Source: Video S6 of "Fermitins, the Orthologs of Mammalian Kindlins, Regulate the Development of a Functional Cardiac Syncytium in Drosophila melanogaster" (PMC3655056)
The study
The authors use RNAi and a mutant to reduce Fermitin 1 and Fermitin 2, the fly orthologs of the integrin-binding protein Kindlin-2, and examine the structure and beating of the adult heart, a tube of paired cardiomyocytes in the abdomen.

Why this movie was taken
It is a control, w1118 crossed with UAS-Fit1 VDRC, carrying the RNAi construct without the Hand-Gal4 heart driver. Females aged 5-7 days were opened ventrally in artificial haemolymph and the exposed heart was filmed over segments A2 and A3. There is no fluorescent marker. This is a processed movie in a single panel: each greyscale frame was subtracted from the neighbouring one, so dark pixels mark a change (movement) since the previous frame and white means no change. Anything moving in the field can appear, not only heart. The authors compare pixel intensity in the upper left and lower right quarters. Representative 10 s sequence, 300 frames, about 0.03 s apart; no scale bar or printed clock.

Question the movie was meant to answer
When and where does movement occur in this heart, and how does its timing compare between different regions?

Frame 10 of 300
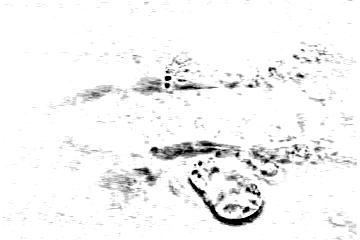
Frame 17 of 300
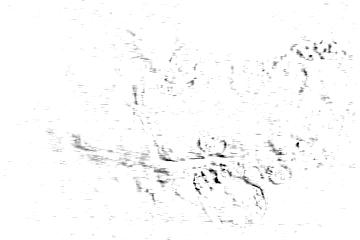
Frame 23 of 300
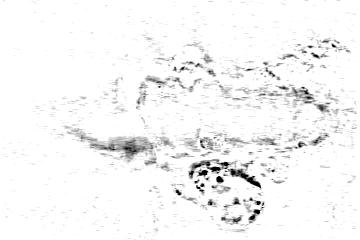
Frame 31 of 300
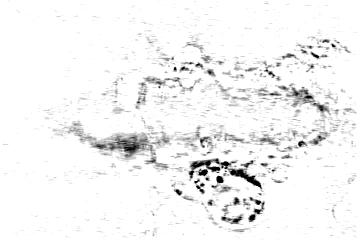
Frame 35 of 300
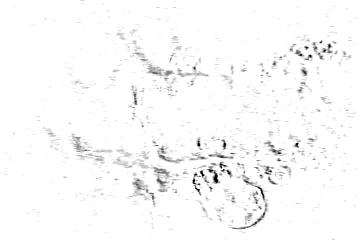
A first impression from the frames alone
The heart has a separate lengthwise cycle that runs ahead of narrowing and widening. Seen: in frames 17, 26, 35, 110, 119, 128 and 295 the round cell changes at its two axial ends before the tube clearly narrows. In frames 77 and 86 cross-tube edges slide back while the walls are still close together. Tissue at both ends takes part at onset, so each point follows a loop (axial pull, inward stroke, axial release, outward recoil), not one line out and back. Established: circumferential myofibrils mainly narrow the tube and do not obviously predict an earlier axial phase. Inference: a neighbouring segment beyond the leading end may contract and relax slightly earlier, or the ventral longitudinal muscle may have its own timing. The background does not mention an axial component, and it would affect any motion-based measure of synchrony.

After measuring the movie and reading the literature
The fly heart tugs lengthwise before it narrows
In three of four control fly hearts the wall slid lengthwise about 25 to 40 milliseconds before it narrowed, while in the fourth, the only one whose beat travelled the other way, the main slide came late; why is not yet tested.

The reader suspected that this control heart moves lengthwise before it narrows. That is seen. The proposed causes are not tested: no heart reverses its beat on film, no end was cut, and the silenced heart S7 moves too little to separate muscles.

Video S6 is a one-sided subtraction of Video S5, so I tracked the raw film. In S5 all six separate landmarks slide left by 4-7 px and complete half of this before half of the narrowing, by 0.17-0.89 frame. Release also precedes recoil. The path is a loop of one sign in 29 of 29 beats for three of three landmarks. Over 84 windows the median lead is 0.86 frame, about 29 ms, though 13% of windows show the opposite order. A synthetic cell moved simultaneously in both directions gives zero lag, and off-heart tissue hardly moves, so blur and rigid motion are poor explanations. Lower-side landmarks also bulge outward 0.4-1.1 px just before narrowing; upper ones barely do. The cross-tube edges the reader cited lost tracking, and the small round cell is distinct from the large pericardial cell.

The lead repeats in S1 and S9, so in three of four control hearts (26 of 26 beats). It fails in S2, where the main lengthwise motion lags in 6 of 6 beats. Narrowing travels left to right in the three leading hearts and right to left in S2. The lag sign therefore follows wave direction in four of four, with only one heart reversed.

I infer that tissue contracting first tugs and fills its neighbour (about 55%). Three results limit this. The main motion is leftward in all four hearts, including S2, where that is away from the wave's origin. The early twitch toward the origin in S2 is only 0.3-0.5 px and missing in the third of the field nearest the origin. Wave slopes are small and weakly correlated with position. A fixed left-pulling structure, such as the ventral longitudinal muscle or a stronger left end, remains possible (about 25%). A 'separate cycle' that always runs ahead, as the title says, does not hold in S2.

The paper notes spiral myofibrils and two-way beating. Its M-modes measure diameter and its synchrony score counts any brightness change; I found no axial component. Figures 2 and 5, on staining and the mutant, were not viewed. The nearest paper opened describes helical and longitudinal fibres without such timing. Searches were abstract-level. Traction by a travelling contraction is ordinary, hence a new case of a known kind. Filming one heart through a reversal at a higher frame rate would decide.

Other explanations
1. A fixed left-pulling structure: ventral longitudinal muscle (VLM) with its own timing, or a stronger left end (about 0.25). For: 4 of 4 hearts move mainly left whichever way the wave runs; a longitudinal layer lies under the heart; S5 axial amplitude grows rightward by 1.1 px/100 px (r=-0.31). Against: that gradient is absent in S1 (r=-0.02) and S2 (-0.08) and opposite in S9 (+0.13); a muscle always ahead of narrowing fails in S2 (6/6 beats lag); S9 reverses within the beat. Not excluded, and compatible with the traction account if the left end is simply stronger. S7 could not test it (0.66/0.77 px, irregular).
2. Shortening or twist intrinsic to spiral myofibrils without neighbour traction (about 0.1). For: spiral arrangement. Against: does not by itself give an outward bulge first or the S2 sign.
3. Alary muscle, body-wall pull, or tilt/focus motion (about 0.07). Not measured; may explain part of the bulge.
4. Rigid drift, subtraction, blur or tracking artefact (below 0.03). Against: still off-heart tissue, zero synthetic lag, raw-movie agreement, three hearts.

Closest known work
Nearest opened: PMC10822924 (passages): helical heart wall muscle, VLM under the heart, alary muscles stretched at systole in Calliphora. Same anatomy; no axial timing in the passages. What remains new: the measured phase between lengthwise and inward wall motion, and its opposite sign in the one heart with reversed wave.
Also opened (passages): PMC10744189, VLM origin, no wall tracking; PMC4482443, longitudinal fibres over transverse cardiomyocyte fibres, structural only; PMC6447591, OCT chamber segmentation and beat counting, 'axial' there is optical. 
Not opened (search openings only): PMC2944847, mosquito heart waves alternate direction; PMC11835490, human aorta pulled lengthwise by heart motion, the same class of mechanism.
Nine searches (38 among them) covered titles and abstracts of open papers only, so absence is weak evidence.

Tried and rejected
Reading direction from S6 alone: one-signed. Tracking the lower wall line, upper bead and cross-line: lost lock, so the cross-tube edges named by the reader were not tracked. First dense run gave no output; redone on a smaller grid, first 120 frames. VLM test in silenced S7: motion too small and irregular; only 7 of 110 windows exceed 1 px on both axes. Local axial strain from amplitude slopes: r -0.31, -0.02, -0.08, +0.13, inconclusive. 'Axial lead in every heart' and 'main pull always toward the wave origin': both rejected by S2.

